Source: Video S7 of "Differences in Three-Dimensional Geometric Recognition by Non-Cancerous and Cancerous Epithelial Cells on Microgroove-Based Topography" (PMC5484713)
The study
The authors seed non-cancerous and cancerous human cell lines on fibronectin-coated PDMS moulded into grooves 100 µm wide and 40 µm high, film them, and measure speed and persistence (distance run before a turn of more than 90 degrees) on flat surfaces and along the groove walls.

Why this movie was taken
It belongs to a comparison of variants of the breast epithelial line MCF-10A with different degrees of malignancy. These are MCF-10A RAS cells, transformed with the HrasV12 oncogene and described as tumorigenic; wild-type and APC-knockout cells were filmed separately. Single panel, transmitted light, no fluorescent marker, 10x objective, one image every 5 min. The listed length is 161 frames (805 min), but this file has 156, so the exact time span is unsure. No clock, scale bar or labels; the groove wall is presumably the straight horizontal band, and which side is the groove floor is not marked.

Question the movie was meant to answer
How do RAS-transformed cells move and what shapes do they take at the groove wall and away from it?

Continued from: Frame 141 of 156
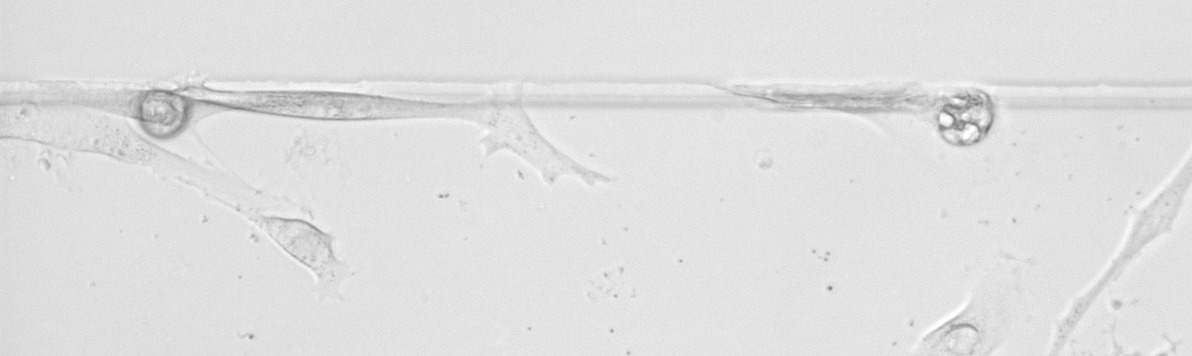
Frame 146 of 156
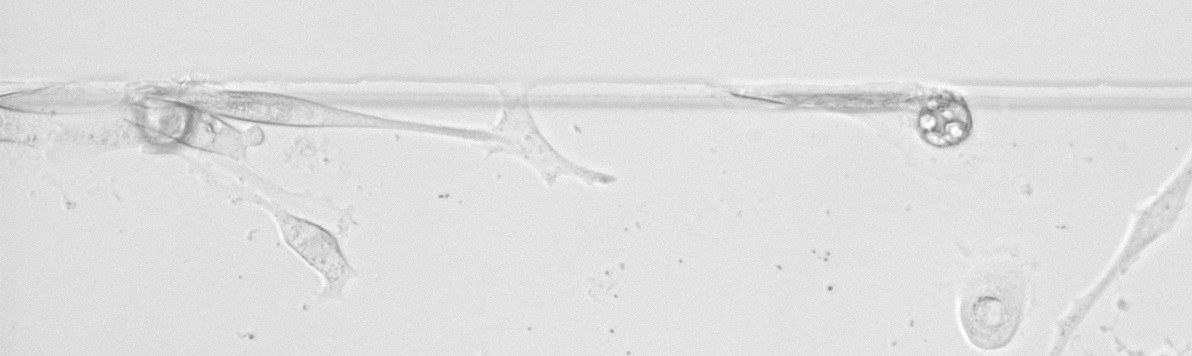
A RAS cell in the crowd seems to push past the still-round cell, so even a balled-up neighbour does not block movement. Its taut margin, seen crossing the sphere, extends beyond it after about 20 minutes; within the next interval a thick granular body appears there, ending in a smooth round bulge off the wall. The bulge looks like a bleb, where myosin-driven pressure lifts membrane from the actin cortex. The round cell beginning to respread is an alternative.

The outgoing spindle reverses. Its thick body moves steadily back into the crowd while its tip stays on the off-wall cell, stretching into a long, straight taper that lifts away from the wall. That adherent former front now acts like a tail.

The broad cell releases its taut side point early, then gathers into an oval as its nucleus moves toward the wall late, so its retreat did not persist. The vacuole-rich cell, still round, closes on the short spindle slightly faster. The triangular cell keeps its outer tip; the oblique cell stays put.

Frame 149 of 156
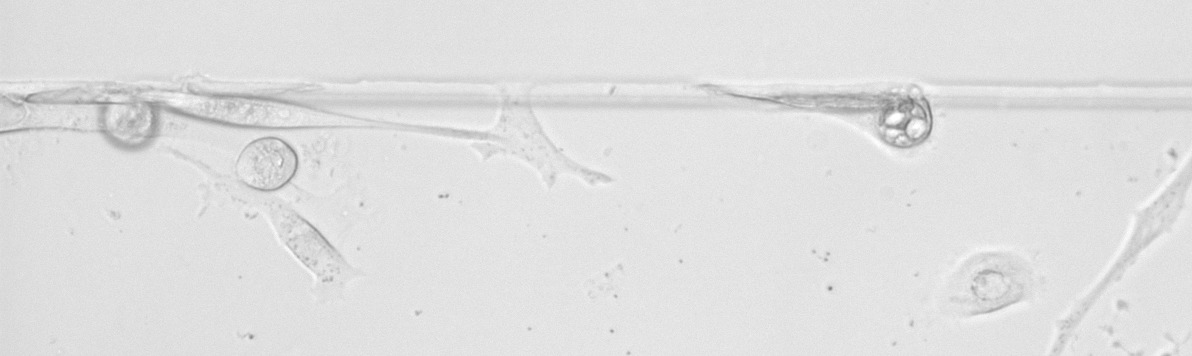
The RAS cell pushing out of the crowd rounds up instead of spreading, which corrects my alternative that the first round cell was respreading: that cell stays spherical and full-sized beside it. The bleb is gone within five minutes. The granular body then loses its taut sides, becomes lemon-shaped and is a smooth sphere by 15 minutes, clear of the crowd beside the triangular cell's tether. Cortical actomyosin probably rounded it as adhesions failed. Mitotic entry is possible, but no division is visible, and two spheres alone do not show one.

The vacuole-rich cell speeds up, covering about three quarters of its diameter. A concave margin joins it to the process along the wall, whose tip also advances, so front traction probably pulls the round body along.

The broad cell frees its last rear edge, rounds, and moves its nucleus nearly one nuclear diameter toward the wall, mostly in the first 10 minutes. It then stretches roughly parallel to the wall, so it re-polarises across the direction it has just moved in. Another thin process extends along the wall past the outgoing spindle, whose tail thins but holds. The oblique cell stays put.

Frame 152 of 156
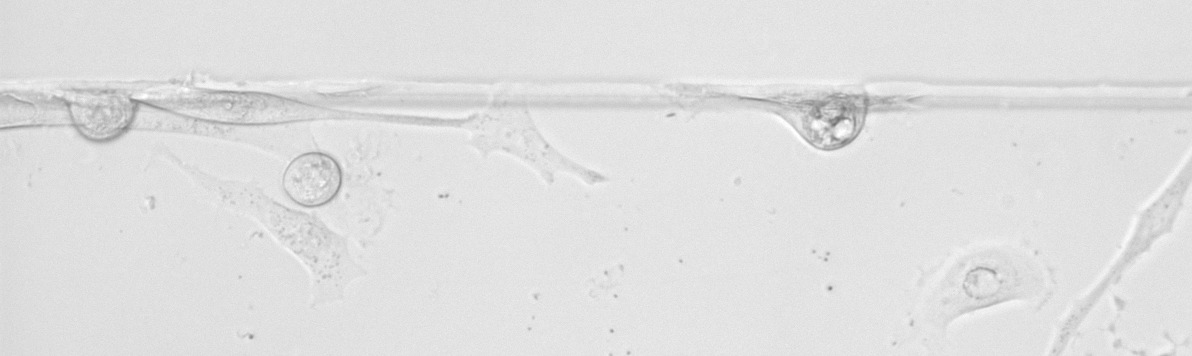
The vacuole-rich RAS cell makes its fastest run yet, its body covering more than one diameter along the wall in 15 minutes while its front advances under half as far. The process between them therefore shortens, consistent with actomyosin pulling the body toward an anchored front. A stationary tapered end is uncovered behind it, probably the short spindle it is sliding over, though a trailing fibre is possible.

In the crowd, the first sphere shifts along the wall and gains taut corners there, suggesting renewed attachment. The second moves outward, slowing; a thin concave edge behind and faint ruffles ahead suggest it is still attached, so calling it clear of the crowd was premature. The triangular cell flattens and broadens into its tether, strengthening its re-adhesion.

The thin wall process keeps advancing, while the outgoing spindle's tail slips early, then holds. The broad cell fans into a crescent, convex toward the wall, with little nuclear movement. The oblique cell stays put.

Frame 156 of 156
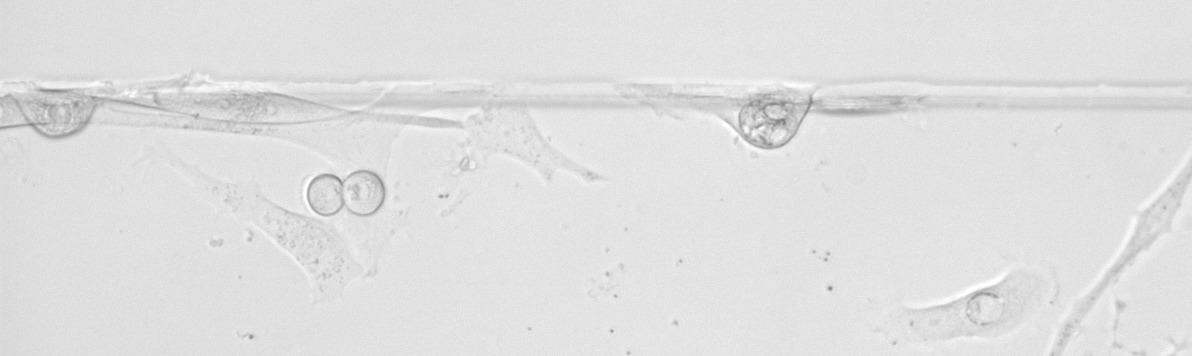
The second sphere divides, so its rounding was mitotic entry; I was wrong to favour failing adhesions. It pinches into a peanut within five minutes and is two round daughters by ten, as expected when an actomyosin ring tightens between separated chromosomes. The division axis starts oblique to the wall, then the touching pair turns nearly parallel to it without respreading. A thin sheet broadens around them, its owner unclear.

The first sphere takes another course: it slides along the wall and flattens into a dome with a visible oval nucleus, supporting reattachment and showing no division.

The vacuole-rich cell runs another body diameter, its front nearly keeping pace. Its rear corner is pulled taut as more of the stationary, striated end emerges, strengthening its identification as the short spindle. The thin wall process advances too. Away from the wall, the broad cell pulls in its wall-facing edge and its nucleus retreats steadily, another reversal. As the movie ends, the wall guides the axis of these cells, but persistence varies between them.

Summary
These RAS cells move by extending protrusions, probably actin-driven, anchoring them to fibronectin, and pulling nucleus and rear forward, probably by actomyosin contraction. The wall gives this cycle an axis but not a fixed direction. Times assume 5 min per frame. By 60 min wall cells advanced as spindles. The compact cell left the wall from about 60 min, met the triangular cell at 90–110 min, and was back at the wall by about 195 min, after that contact broke and its partner moved away. From about 210 min the long spindle and vesicle-containing cell reversed and ran back along the wall into a crowd, where cells overlapped and slid past each other. At about 420 min the small off-wall cell's strap toward them snapped and recoiled. The triangular cell rounded by 350–360 min, regained corners from about 575 min and lay flat along its tether by 755 min. The vacuole-rich cell entered near 520 min and kept one direction to the end, slowing to about a third of its pace around 630–720 min and moving fastest after 740 min. One cell rounded near 740 min and had divided by 765 min. The short spindle and oblique cell hardly travelled.

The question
The movie answers partly. At the wall, many RAS cells become narrow spindles aligned with it (frames 1, 33, 141), but some are compact or round. Two make long one-way runs at similar mean speed: the vesicle-containing cell as a spindle or blunt cylinder (about frames 53–117) and the round vacuole-rich cell (frames 105–156). Others reverse (frames 45–73, 141–146) or stay put. Away from the wall, shapes are more varied: triangular, multi-cornered, fan-like, round or elongated (frames 1, 105, 156). The broad cell there repeatedly changes axis and direction (frames 118–156), while the oblique cell stays elongated without travelling. In the paper's wild-type movie (Video S1), most wall cells are rounded bodies with a thin process along the wall and also reverse, so neither the rounded running shape nor turning is specific to RAS. Few cells, no scale and no flat-surface comparison mean that typical speed, persistence and the effect of RAS cannot be established.

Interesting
1. The vacuole-filled cell migrates steadily while round, pulled behind a thin process along the wall. Wild-type cells also run round, so the vacuoles, not the roundness, are the oddity. Ras-driven macropinocytosis could fill them; stress or an engulfed cell are alternatives. I am confident of the run, not the vacuoles' origin. Fluorescent dextran uptake with and without EIPA, plus membrane and lysosome markers, would test this.

2. Contact outcome differs by place: one pair separates on open substrate, whereas wall cells often overlap and slide. The edge may restrict repolarisation or allow stacking at different heights. Confidence is low, with one open-substrate encounter, and a wild-type wall cell turns back after contact in Video S1. Scoring many collisions, with confocal height imaging and RhoA sensors, would test it.

3. The triangular cell stays round for more than three hours, then respreads along its old tether. In mitotic MCF-10A, retraction fibres guide respreading and HRasV12 makes them sever more often (PMC7614879); here a cell that does not divide may use such a remnant as spatial memory. Confidence is moderate for the path, low for the mechanism. Laser-cutting the tether and imaging paxillin or integrin would show whether respreading loses that direction.

